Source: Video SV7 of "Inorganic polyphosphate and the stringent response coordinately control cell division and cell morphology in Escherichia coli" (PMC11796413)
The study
The authors compare wild-type E. coli MG1655 with mutants unable to make polyP (ppk), (p)ppGpp (relA spoT), or both, testing growth on different media and examining live cells by time-lapse confocal microscopy and fixed or frozen cells by electron microscopy.

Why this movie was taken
It is one of several films of live mutant cells carrying a fluorescent division reporter. The strain is the ppk relA spoT triple mutant (MJG2405), which lacks both polyP and (p)ppGpp. Exponential-phase cells were placed on a rich LB agarose pad containing 1 mM IPTG at 37°C, with no added stress. Single panel: grey is transmitted light (differential interference contrast), showing cell outlines; green is GFP fused to the division protein FtsZ, induced by IPTG. The printed clock runs from 00:00 to 02:50, read as hours:minutes; 35 frames, so about 5 min apart. Scale bar 5 µm.

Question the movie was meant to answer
How do cells of this mutant grow and divide on rich medium, what shapes do they have over time, and where is the FtsZ signal within them?

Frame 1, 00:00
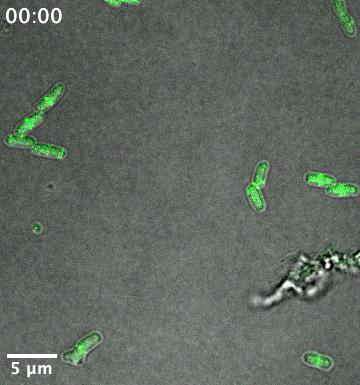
These E. coli cells grow by inserting new wall along a rod-shaped body, then split at midcell. FtsZ, a tubulin-like GTPase, normally polymerizes there into a membrane-tethered ring that recruits the septum-building machinery, while the Min system and nucleoid occlusion keep rings away from the poles and chromosome. (p)ppGpp is known to tie growth and ribosome synthesis to nutrient supply, and polyP acts broadly as a phosphate polymer and protein chaperone. This triple mutant makes neither, so the film asks whether growth and division stay coordinated even when nutrients are plentiful.

At the start, most cells are ordinary short rods, about 3–4 µm long, and several sit as end-to-end pairs or a bent chain of four, so these cells have recently been dividing. FtsZ-GFP fills the cells, but the isolated rod and the upper chain cells already concentrate it near midcell, roughly twofold over the rest of the cell, as patches rather than crisp bands. Rings may be starting under a large unassembled pool from IPTG induction. The lowest chain cell is instead brightest at its outer pole. Two bodies already hint at misplaced growth or division: one cell flares into a lopsided, nearly forked end, with FtsZ at its neck, and a sphere about 1 µm across carries FtsZ signal. The sphere may be a minicell pinched off near a pole, or a rod seen end-on.

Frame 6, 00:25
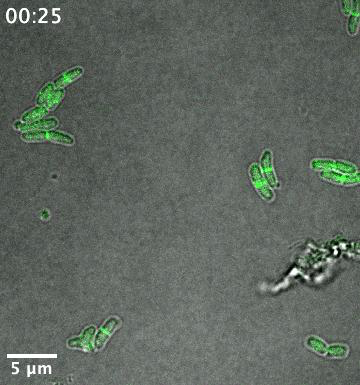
The mutant cells grow and divide quickly on rich medium, and most place FtsZ correctly, so the patchy signal at the start did not mean that ring assembly had failed. Rods lengthen and show clear midcell FtsZ bands, including the lowest cell of the chain. The isolated rod constricts at midcell and becomes two cells by 00:25, and the two upper chain cells also divide.

Placement sometimes fails, though. One chain cell gathers FtsZ at its outer pole, and that pole is now a small rounded bulb set off by a constriction, probably a minicell forming. A rod in the central pair has a similar tiny knob. Weakened Min-type exclusion or excess FtsZ from IPTG induction could each allow this.

The forked cell assembles FtsZ where its straight arm meets the misshapen part and divides there, yielding a normal rod, which soon builds its own ring, and a branched sister that keeps the defect. The sphere has not enlarged, which favours a minicell or an inert body.

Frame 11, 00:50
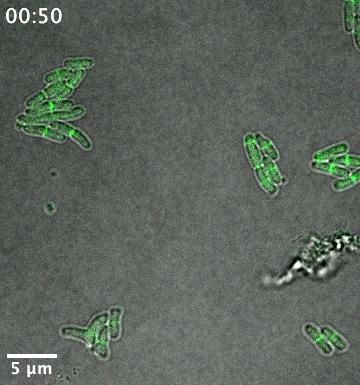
The mutant cells keep growth and division coupled through another round on rich medium: most rods lengthen, split at midcell and soon build new FtsZ rings. Both central rods divide across their bands, the right one first, and the pair beside them becomes four cells. The lowest chain cell divides near 00:30, and its daughters show rings by about 00:40. Such rapid reassembly fits FtsZ subunits being reused from the old ring. Without (p)ppGpp, fast growth here probably relies on the abundant nutrients.

The misplaced divisions remain local. The central knob stays small and dim while its parent divides normally, as expected of a chromosome-free minicell. One long chain cell reaches about 6 µm; its midcell band, sharp at 00:45, is now weaker, perhaps disassembling late in constriction.

The branched cell extends its arms into a clear Y without a crisp ring, so wall growth continues along the abnormal axes. Its normal sister has meanwhile divided, suggesting the defect follows inherited shape.

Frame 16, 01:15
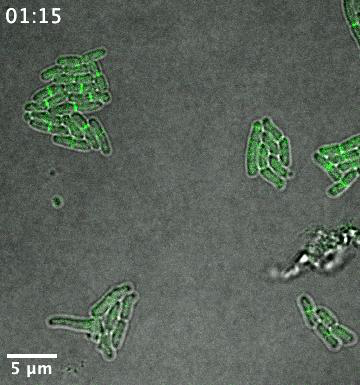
The mutant cells complete another round of division, most 25–40 minutes after the last one, and biomass doubles about every 34 minutes, so losing both polyP and (p)ppGpp has not blocked the cycle on rich medium. In three of the four central cells, FtsZ bands span midcell at 01:00, shrink toward points at 01:05 and are gone by 01:10, as expected when a ring closes with the septum and disassembles. Both cells of the lower pair also divide, and the large chain now carries many new rings. Diffuse FtsZ-GFP has fallen to less than half its starting level, by dilution, bleaching or both, so rings stand out better.

The fourth central cell builds no midcell ring. Its FtsZ was brightest at one pole at 00:50, and it exceeds 5 µm undivided while its neighbours split. Growth therefore continues without a ring; the polar FtsZ may have delayed assembly at midcell.

The branched cell concentrates FtsZ at its junction near 01:05, and by 01:15 one arm has separated as a thick rod, while its side arm lengthens without dividing. The defect is not confined to that remnant: in the rod-shaped sister's line, a daughter cut off around 01:00 is swollen, then becomes a wedge with a side bump by 01:15. The sphere remains inert.

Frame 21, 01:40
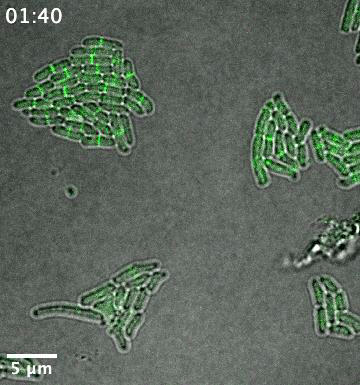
The mutant cells complete another round of division, and even the two abnormal lineages recover usable division sites. In the long central cell, polar FtsZ fades after 01:20 while a midcell band builds, brightest at 01:30–01:35. By 01:40 that band is gone and the cell, about 8 µm long, appears split there. This supports the idea that polar FtsZ delayed the midcell ring, probably by competing for subunits. A small rounded body at its former FtsZ-rich pole may be a minicell, so the polar assembly may also have constricted. Most neighbours form rings and divide on schedule.

In the branched lineage, FtsZ gathers at the base of the side arm at 01:30, and by 01:40 the arm has separated as a curved rod about 7 µm long. The thick rod shed earlier has also divided in two. A broad, angular remnant with diffuse FtsZ stays at the junction. Division thus trims rod-shaped cells from a misshapen core, probably because a narrow arm supports a closed ring better than the wide junction does.

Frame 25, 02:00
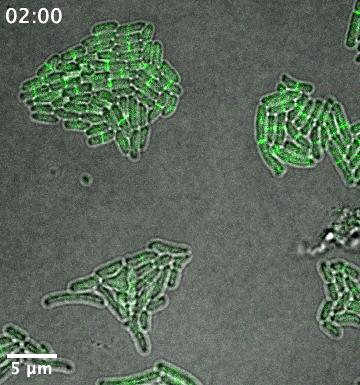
The mutant cells keep cycling rapidly at higher density, and packing now helps decide where they lie. At the large colony's lower edge, a cell with a sharp FtsZ band at 01:40–01:45 has split by 01:50, and by 02:00 one daughter carries a midcell band again. Growth pressure probably turns the cells beside it into a steep fan; bright, overlapping outlines elsewhere at 02:00 may be cells starting to climb over others.

The long cell that skipped a division is back on schedule. Its two daughters hinge apart at the 01:40 cut by 01:45–01:50. The lower one grows from about 5 to 6.5 µm and builds a new FtsZ band near its own midcell at 01:55, which still marks a kink there at 02:00. A division about 20 minutes after the last fits a daughter born unusually long.

The branched lineage's curved rod also divides, leaving unequal rods of about 6 and 4 µm, although no strong ring preceded this. The angular core persists with diffuse FtsZ and no visible cut. In the wedge-shaped cell at the cluster's lower tip, FtsZ fills the wide part down to the neck of its straight arm. At the lower edge of the view, long cells of another colony begin to grow in from about 01:50.

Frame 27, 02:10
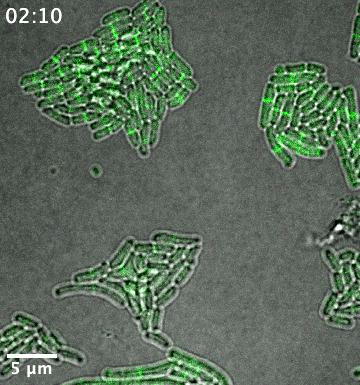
The large colony is now building upward as well as outward. The bright, overlapping outlines confined to part of its interior at 02:00 spread across the middle by 02:10, while its rim stays mostly a single layer. This strengthens the earlier guess of climbing; in other E. coli microcolonies under agarose, mechanical compression similarly starts the move into a second layer near the centre (PMC4208374). FtsZ positions in the overlapping cells are no longer reliable to read.

Where cells lie flat, division continues. In the neighbouring colony, several side-by-side rods carry sharp midcell FtsZ bands. Its kinked uppermost cell straightens along the edge, shows a sharp band at 02:05 and is cut there by 02:10. A broad cell at that colony's base has strong, patchy FtsZ but no visible cut.

In the branched lineage, the curved rod grows from about 6 to 7.5 µm without a clear ring, its inner pole sliding along its neighbours. The angular core stays undivided. The wedge-shaped cell at the cluster's lower tip, in contrast, sheds its straight arm: a cut crosses the neck by 02:05, releasing a short rod and leaving the wide part behind. Misshapen cells in this cluster can therefore still divide, but at a narrow arm.

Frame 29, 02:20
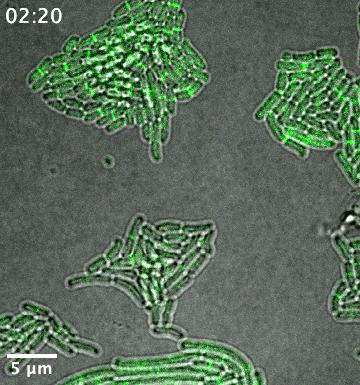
The mutant's delayed division catches up in several cells. The curved rod of the branched lineage, still whole at 02:10, is cut at its bend by 02:15 although it never showed a sharp FtsZ band, so its division was late rather than blocked; a faint or brief ring could have been missed. Rods at that cluster's upper and left edges also split. The angular core pushes out a new, tapering arm along the inner left side and holds brighter FtsZ than its neighbours, so wall growth there continues along a chosen axis before any cut. Bright overlaps around it suggest that this smaller colony is starting to pile up.

In the neighbouring colony, two edge rods split where FtsZ bands stood at 02:10, and one pair swings into a kink. The broad basal cell keeps strong, patchy FtsZ without dividing.

The large colony's overlap spreads further, and growth pressure probably drives the cell at its lower tip about 1.3 µm outward between its neighbours. Below the branched cluster, curved cells lie side by side, the outer ones about 9 µm long without visible septa, with some shorter cells at the bundle's end, so division efficiency differs between lineages.

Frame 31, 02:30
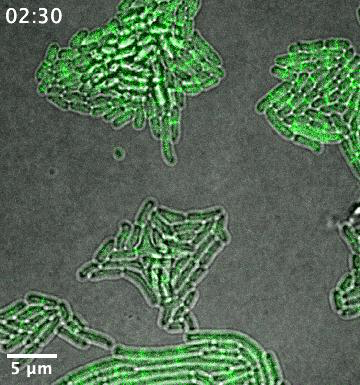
The mutant cells keep converting growth into division, and growing colonies now begin to press on one another. In the branched cluster, the outermost left rod, already notched about 2 µm from its outer pole at 02:25, is by 02:30 two unequal cells of roughly 2 and 3.4 µm, meeting at a kink. At the lower tip, the rod wedged against the long-cell colony becomes two short cells folded into a V, probably because their growth is blocked end-on. A rod just above also divides. The angular core is now star-shaped with concave sides. FtsZ concentrates at the base of its left arm from 02:25, the narrow kind of site where this core released its earlier arms.

In the large colony, whole rods now stand out in the overlap, fitting a second layer. Its tip cell advances about another 1 µm, while a flanking cell carries a sharp FtsZ band.

The long cells below, some near 10 µm, still extend with few clear septa, and their front reaches the tip of the lower-left colony. Their FtsZ signal is strong but mostly diffuse or patchy, so poor ring assembly or activation explains their length better than a lack of FtsZ. E. coli without ppGpp in LB-glucose is known to form such mixtures of slightly elongated cells and filaments (PMC10746185).

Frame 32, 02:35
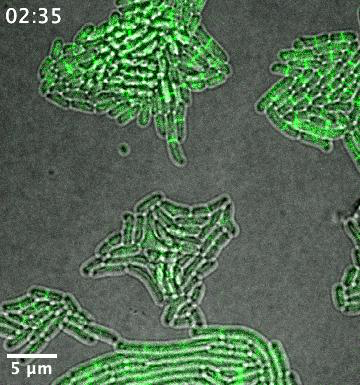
The mutant cells are still starting division cycles. The tip cell of the large colony, with only diffuse FtsZ at 02:30, carries a sharp band near midcell at 02:35. It is now about 5.4 µm long, so FtsZ can assemble here within about five minutes, while the cell is still being pushed outward and curving. The band in its flanking cell persists but looks weaker, with no cut yet. In the neighbouring colony, several edge rods also gain bands, while its broad basal cell keeps patchy FtsZ and stays whole.

In the branched cluster, the FtsZ at the base of the core's left arm shrinks to a small spot at a narrowing neck, so the core is probably dividing there rather than across its wide body. An upper rod swings toward the edge line, probably under pressure from growth behind it, and a rod at the upper margin appears to kink at a new division. Abnormal shape is not confined to the core: a corner cell has a flared, concave-sided body, and the wide cell left at the lower tip is now angular too.

The long cells gain no clear bands, though a few bright junctions appear near their left end; one slides roughly 1 µm along the outside of the bundle, as expected when elongation continues with little division.

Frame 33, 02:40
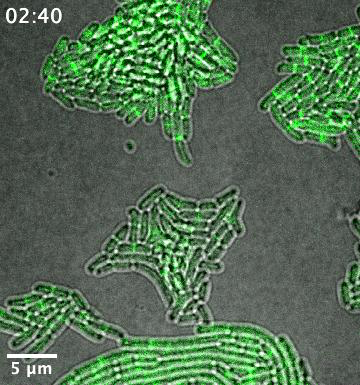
The large colony's tip cell is now in mid-constriction. Its FtsZ band, about 1 µm wide and spanning the cell at 02:35, has shrunk to a compact, brighter spot of roughly 0.7 µm at 02:40, as expected when a ring tightens with the ingrowing septum. Assembly to visible narrowing thus took no more than about ten minutes. The flanking cell, whose band was fading, now appears split there, so that weakening probably marked late division.

In the branched cluster, the misshapen core divides: its left arm, tipped by an FtsZ spot five minutes earlier, is now a separate rod about 3.5 µm long. This new rod already carries a midcell FtsZ band, so the site at its base was abandoned and a normal one chosen within about five minutes. The core itself keeps diffuse FtsZ. Rods on the left and right edges divide, the kinked upper-margin rod reads as two cells, and a small right-edge rod swings outward, probably pushed from within. The flared corner cell remains uncut.

The neighbouring colony's broad basal cell also stays whole with patchy FtsZ. In the long-cell bundle, bright junctions now line up across several adjacent cells near the left end, so some of these cells have probably divided late, while an outer one slides about 1 µm further.

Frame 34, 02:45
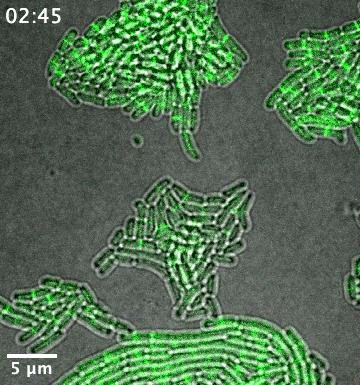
The tip cell of the large colony finishes dividing. Its compact FtsZ spot of 02:40 is gone by 02:45, and the outer daughter, about 3 µm long, now holds only diffuse signal. This supports the closing-ring reading: from no visible band at 02:30 to disassembly took at most about 15 minutes, so the assembled division machinery works quickly without polyP or (p)ppGpp. Released FtsZ should be reusable, but neither daughter has a new ring yet. A cell on the left flank strengthens its own band instead.

In the branched cluster, the long curved rod along the concave lower-left side, about 5 µm, now appears split at a kink, and the rod beyond it becomes two short cells. A left-edge rod also seems to divide, while a right-edge rod is pushed further outward. The rod just shed by the angular core keeps its midcell band, while the core holds diffuse FtsZ. The flared corner cell lengthens into two arms meeting at an elbow.

Overlapping cells now cover part of the neighbouring colony's base, so its broad cell can no longer be judged whole. Bright junctions persist among the long cells, but most of their length remains unseptated.

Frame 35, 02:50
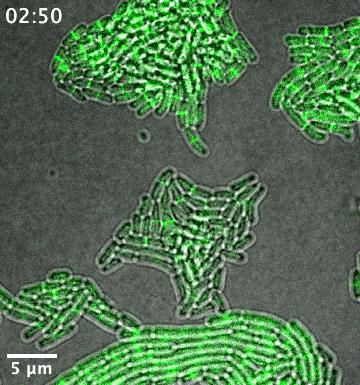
The mutant cells begin another division cycle straight after finishing the last. The outer daughter at the large colony's tip, with only diffuse FtsZ at 02:45, now concentrates it near midcell at about 3.3 µm long. It is still a patch rather than a crisp band, but its timing fits reuse of subunits from the ring that closed minutes earlier. This daughter also tilts further away from its neighbours, probably hinged at the fresh septum. Most other displacement is field drift, since the isolated sphere shifts equally. The left flank cell keeps its bright band, not clearly narrowed.

In the branched cluster, FtsZ in the angular core becomes much brighter without a visible cut, and the rod it shed by 02:40 has tightened its midcell band to a spot. The corner cell is now a bent, two-armed body with FtsZ at the elbow, so its flare was a real shape defect and the elbow may be its next division site.

The long cells remain mostly unseptated, with a few late junctions. Over the film, the mutant usually places and closes rings promptly on rich medium, with shape and division defects confined to some lineages; without wild type in this film, neither mutation can be assigned the cause.

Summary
This *E. coli* mutant couples wall growth to division through FtsZ, which assembles at midcell, tightens with the septum and disperses for reuse. At 00:00 most cells are short rods with patchy FtsZ, often already densest near midcell; clear bands and divisions follow by 00:25. The chain of four becomes a colony of roughly 20 cells by 01:15, and colony area doubles about every 34 minutes without polyP or (p)ppGpp. One edge cell shows the cycle clearly: a band appears at 02:35, narrows to a spot at 02:40 and is gone at 02:45, and its outer daughter gathers FtsZ again by 02:50. Some lineages depart from this pattern. A forked cell becomes a Y by 00:50, and its misshapen core then sheds rods by 01:15, 01:40 and 02:40, each after FtsZ gathers at the base of an arm. Long, mostly unseptated cells grow into view from about 01:50. From 02:00 the large colony overlaps in its interior, probably because growth pressure lifts crowded cells into a second layer.

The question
The movie answers partly. On rich medium, most of these mutant cells grow fast, stay rod-shaped and divide at midcell FtsZ bands (01:15, 02:10, 02:35). A minority are abnormal: the forked lineage (00:00, 01:15, 02:10) with a second misshapen cell from 01:00 and a flared one from 02:20, small polar knobs that may be minicells (00:25–01:40), and long parallel cells with strong, mostly diffuse FtsZ and few septa (02:10–02:50). FtsZ also gathers at some poles and at arm bases. In the companion films, branched and very long cells recur in this mutant on LB (SV8), while the wild-type cells in view (SV4) stay unbranched rods with crisp midcell bands. Three things limit the answer: overlap hides FtsZ positions late on, the long cells' origin lies outside the view, and IPTG-induced FtsZ-GFP may itself alter division. Without the single mutants filmed alongside, no defect can be assigned to either missing molecule. E. coli lacking only ppGpp is known to filament in part of the population in LB-glucose (PMC10746185), so the long cells need not depend on polyP.

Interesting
The forked cell's core keeps its shape while releasing three rods at narrow arm bases, so the defect may reside in inherited wall geometry. It is not strictly confined to the core: a swollen cell arose around 01:00 from the rod-shaped sister's line and itself shed an arm by 02:05. Branching in other *E. coli* mutants is linked to misplaced FtsZ and patches of inert wall (PMC5515816). Confidence is moderate, as overlap obscures the core by 02:50. Labelling new wall with fluorescent D-amino acids and tracking MreB in shed rods and core would test this.

One central cell held FtsZ at a pole around 00:50 and skipped a division; its midcell band built up as the polar signal faded (01:20–01:35), and its lower daughter had a new midcell band by 01:55. The two sites may compete for FtsZ, possibly after weak Min exclusion; in *Bacillus subtilis*, polar ring disassembly coincides with midcell assembly and fails without MinD (PMC7078482). Confidence is low to moderate, from one cell. Imaging MinD while titrating IPTG, with DNA stain to check for minicells, would help.

Long cells elongate beside normally dividing colonies on one pad, suggesting lineage-specific failure of ring assembly or activation. The difference is fairly clear; its cause is unknown. Their strong FtsZ-GFP signal argues against FtsZ shortage; ppGpp-null cell-to-cell variation, excess FtsZ, SOS induction or a mutation could explain it. Tracking founders with an SOS reporter, then recovering and sequencing them, would discriminate.

